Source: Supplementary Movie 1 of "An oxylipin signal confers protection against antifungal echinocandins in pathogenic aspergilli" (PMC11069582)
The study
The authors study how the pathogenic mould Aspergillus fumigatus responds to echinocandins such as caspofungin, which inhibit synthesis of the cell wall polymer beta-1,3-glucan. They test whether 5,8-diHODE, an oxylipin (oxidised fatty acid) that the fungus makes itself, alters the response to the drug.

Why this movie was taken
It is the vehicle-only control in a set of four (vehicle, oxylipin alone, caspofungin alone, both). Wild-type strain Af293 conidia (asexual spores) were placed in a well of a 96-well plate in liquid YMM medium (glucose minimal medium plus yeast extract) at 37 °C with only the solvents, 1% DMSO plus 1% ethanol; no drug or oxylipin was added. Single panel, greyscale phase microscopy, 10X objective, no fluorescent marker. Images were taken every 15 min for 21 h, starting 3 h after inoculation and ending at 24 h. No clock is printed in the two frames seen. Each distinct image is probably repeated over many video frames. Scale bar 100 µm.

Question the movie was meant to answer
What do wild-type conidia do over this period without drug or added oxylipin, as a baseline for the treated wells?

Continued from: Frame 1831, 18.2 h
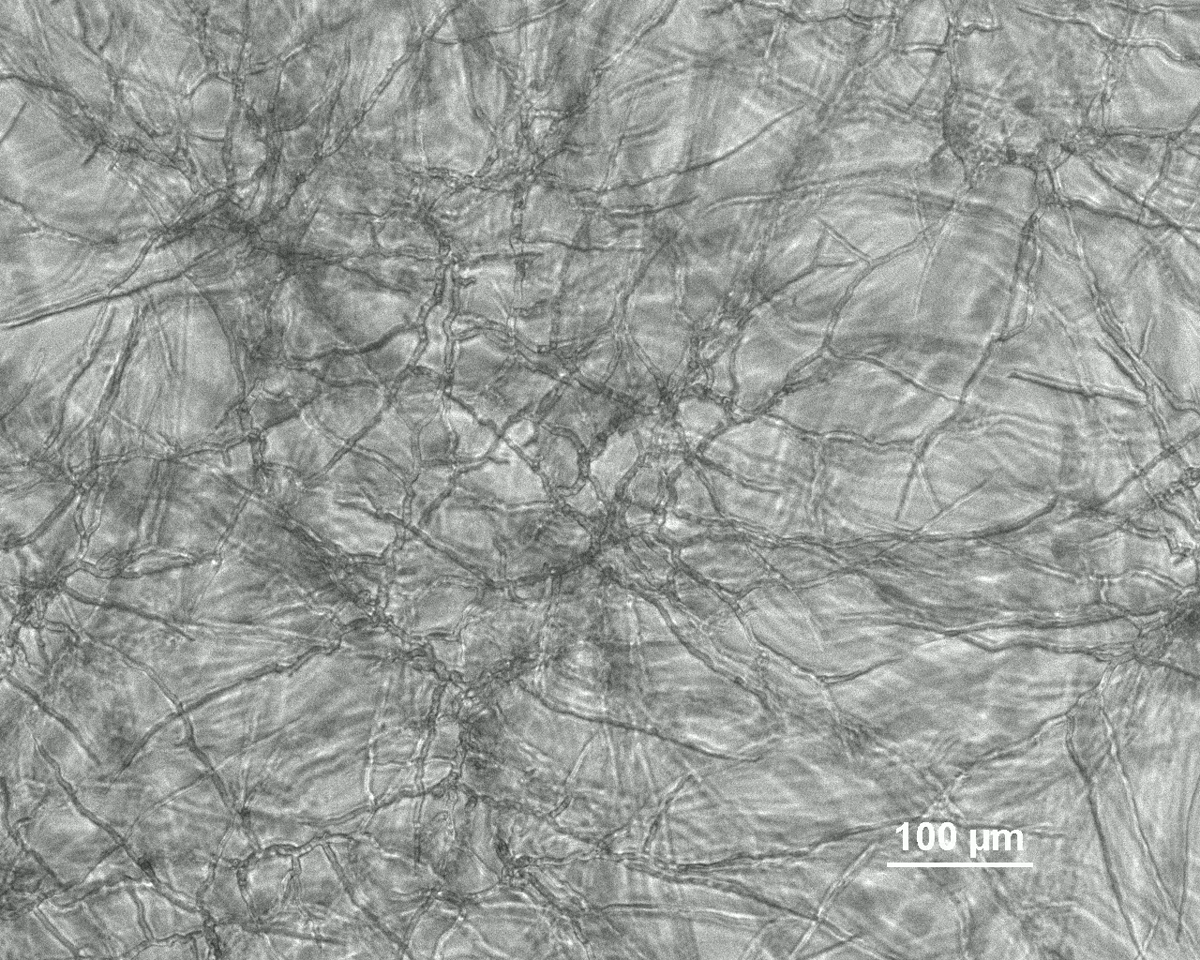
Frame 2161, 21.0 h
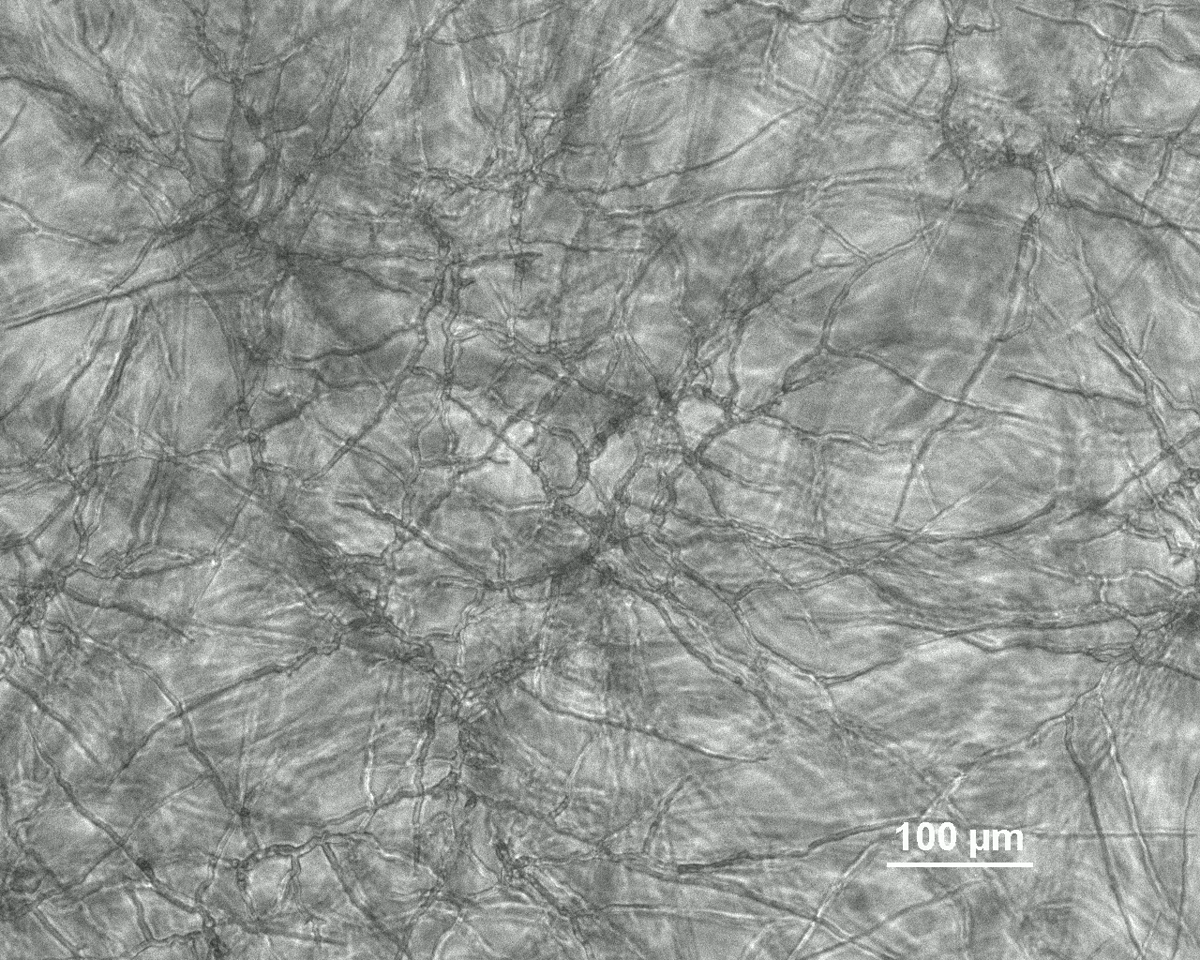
The mycelium has entered a slower phase in the focal plane: the early-built network persists almost unchanged, while a minority of tips keep growing and the mat probably thickens above it. From 18.2 to 21.0 h, several short tips in the right-hand mesh stay put. One neighbouring branch, however, grows past the hypha it had reached at 18.2 h and gains roughly 60 µm. That meeting did not end in a halt or an evident tip-to-side fusion, and growth in the same space weakens local depletion as a full explanation for the stalled tips. Unequal supply from the hyphae behind could also contribute.

A lower-right hypha advances about 100 µm, roughly 35 µm per hour, until it leaves the view, so wall synthesis at active tips continues. Blurred hyphae darken and veil the older mesh, consistent with growth in depth, though focus drift could contribute. No bursting, widespread lysis or recognisable spore-bearing heads are visible.

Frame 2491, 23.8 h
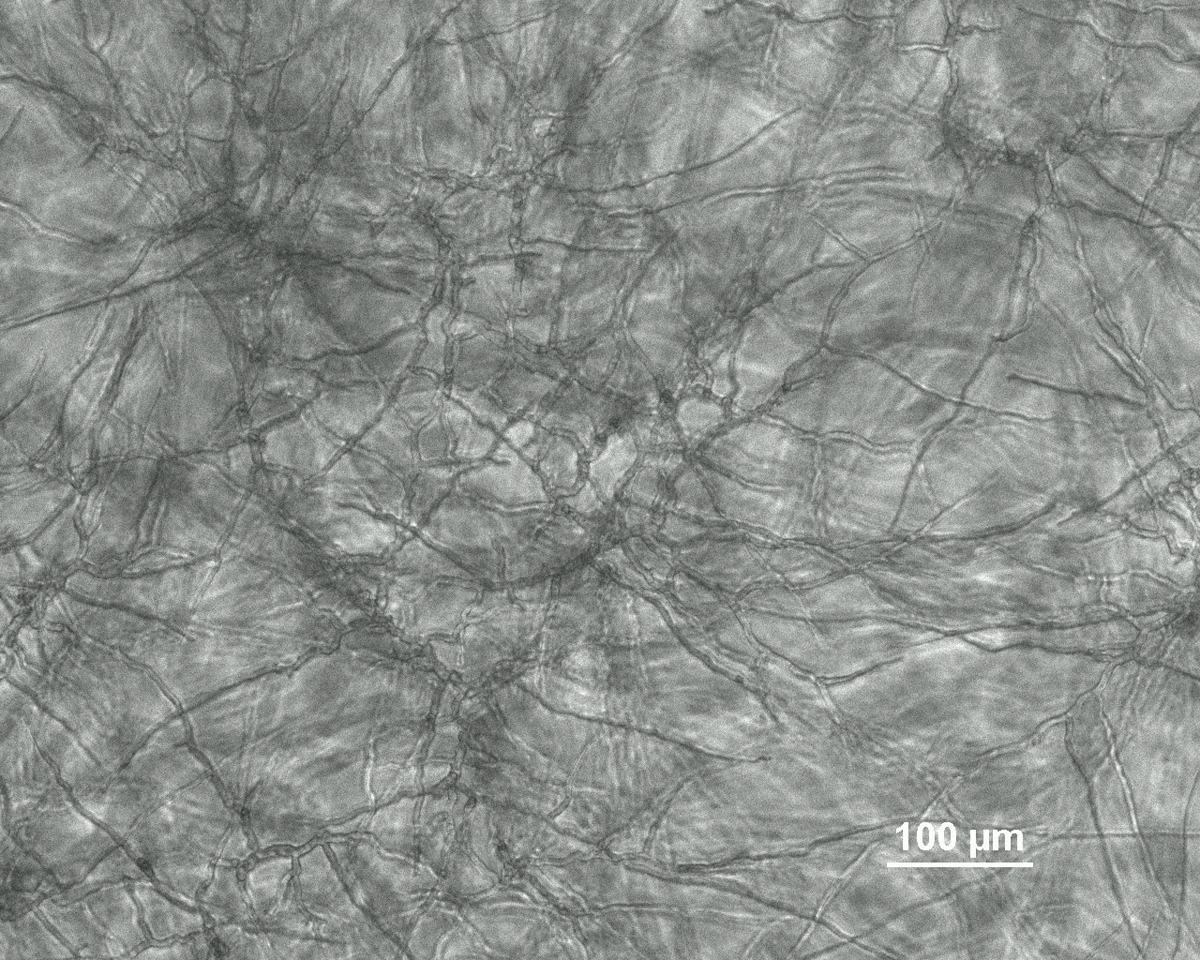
Most of the mycelium in the focal plane has stopped changing, but a few tips still grow. From 21.0 to 23.8 h the in-focus hyphae keep their positions, including the stalled tips in the right-hand mesh and one below the centre. A thin hypha at the lower right, however, keeps extending at roughly 30 µm per hour until about 23.0 h, when its tip reaches another hypha and can no longer be told from it. The branch that had grown past its neighbour in the right-hand mesh also creeps on, at perhaps 15-20 µm per hour, under the blurred layer. Wall synthesis therefore continues at selected tips even in this crowded layer.

The blurred texture over the older hyphae shifts gradually and their contrast softens, consistent with more hyphae overhead, though focus drift or changing light could do the same. In other work, submerged 24 h biofilms of the same strain have a bottom layer of about 50 µm running along the surface, while hyphae above turn upward toward the air (PMC8545126). Upward growth of that kind probably underlies the arrest of most lower tips here, and low oxygen or nutrients at the well bottom could favour it. The older hyphae stay in register, probably anchored; in other work, *A. fumigatus* adheres to plastic through the polysaccharide galactosaminogalactan (PMC3749958). Their walls look intact, without visible bursting, but intact walls alone cannot show that every compartment is still alive.

The untreated baseline is thus swelling, germination, branching and a dense persistent mat, with no recognisable sporulation by 23.8 h.

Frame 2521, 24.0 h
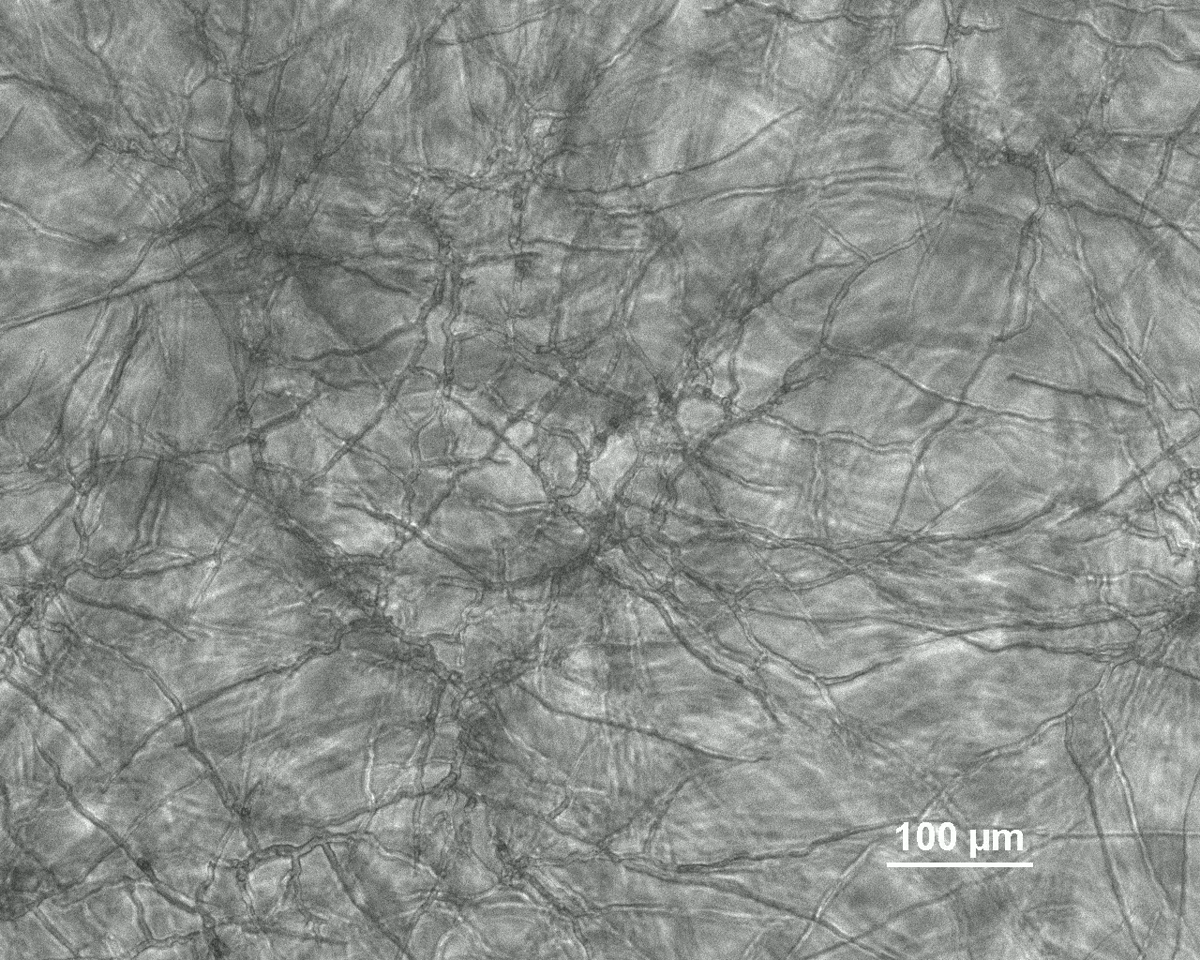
The mycelium does not visibly change over this last, roughly 15-minute step. The in-focus hyphae, their branch points and the stalled tips keep their positions, including the blunt tip below the centre and those in the right-hand mesh. These tips had already held still for hours, so they are probably arrested or very slow rather than merely between frames. A step this short cannot show that all growth has ended: a tip creeping at 15-20 µm per hour, like the mesh branch just before, would gain only 4-5 µm. Only the blurred texture of the overlying hyphae shifts slightly, too little to separate growth from focus or light changes.

The hyphae show no bursting or collapse, so the slowdown looks more like a crowded, possibly resource-limited colony than wall failure. Phase contrast cannot show whether the lower compartments are still metabolically active. For the treated wells, early germination, tip extension and branching are therefore the more informative comparisons, since overlap and slowing obscure growth differences by 24 h.

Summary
*Aspergillus fumigatus* builds a mycelium by changing where it adds cell wall: over the whole spore first, then at one tip, then at many. The conidia were small and round at 3 h, swelled fairly synchronously from about 4 to 6.5 µm by 5.8 h, and began bulging on one side from about 6.5-7 h. By 8.5 h nearly all had a germ tube, the longest germlings about 25-30 µm; the late spores followed. Extension sped up after about 9.5 h, and branches or second tubes appeared from about 10.3 h. By 14 h leading tips advanced at roughly 50-70 µm per hour, and some faster by 16 h, probably supplied with vesicles by ever longer hyphae behind them. Colonies interlaced by 14-16 h, with tips passing across one another, and the mat filled almost all of the field by 17-18 h. Then some enclosed tips stalled while tips in open medium kept 60-70 µm per hour until they left the view, and a minority continued at about 20-35 µm per hour until 21 h. From 21 to 24 h most of the in-focus network hardly changed, but a few tips still crept on at about 15-30 µm per hour, while overlying growth probably continued. No bursting or sporulation was seen.

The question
Without drug or added oxylipin, wild-type conidia swell, germinate, branch repeatedly and form a dense mat within 24 h. The movie answers this clearly for timing and form: 3.0 and 5.8 h show swelling, 8.5 h germination, 11.2-16.0 h extension, branching and merging, and 18.2-24.0 h crowding and slowing. It answers only partly for late growth, because overlap and depth hide new tips and biomass. Compartment viability, septation and fusion are unresolved. This is one field with solvent present, so it cannot rule out an effect of DMSO or ethanol, or show what the drug or 5,8-diHODE does.

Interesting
1. Some tips enclosed in the mesh stall after about 16-18 h while a close neighbour nearly halts at another hypha, then passes it and grows on. Local depletion alone may not explain this; unequal supply from behind could. The difference is fairly certain, the cause is not. Test with fresh medium, oxygen sensors, and labelled vesicles or calcium in stalled and growing tips.

2. Spores swell together but polarise unevenly, some still round or oval at 8.5 h. This could reflect differences in stored reserves or spore age, and might spread risk. I am confident of the spread, not its cause. Test by tracking single spores from age-matched stocks with a metabolic reporter, and checking whether late germination is inherited.

3. Short germ tubes often bend at 8.5 h, whereas many leading hyphae at 16 h run straighter. The Spitzenkörper, the vesicle cluster at the tip, may become more stable as the hypha matures. I am moderately sure of the change, but crowding and focus bias the comparison. Test by measuring curvature in 3D with labelled vesicles, microtubules and polarity markers.

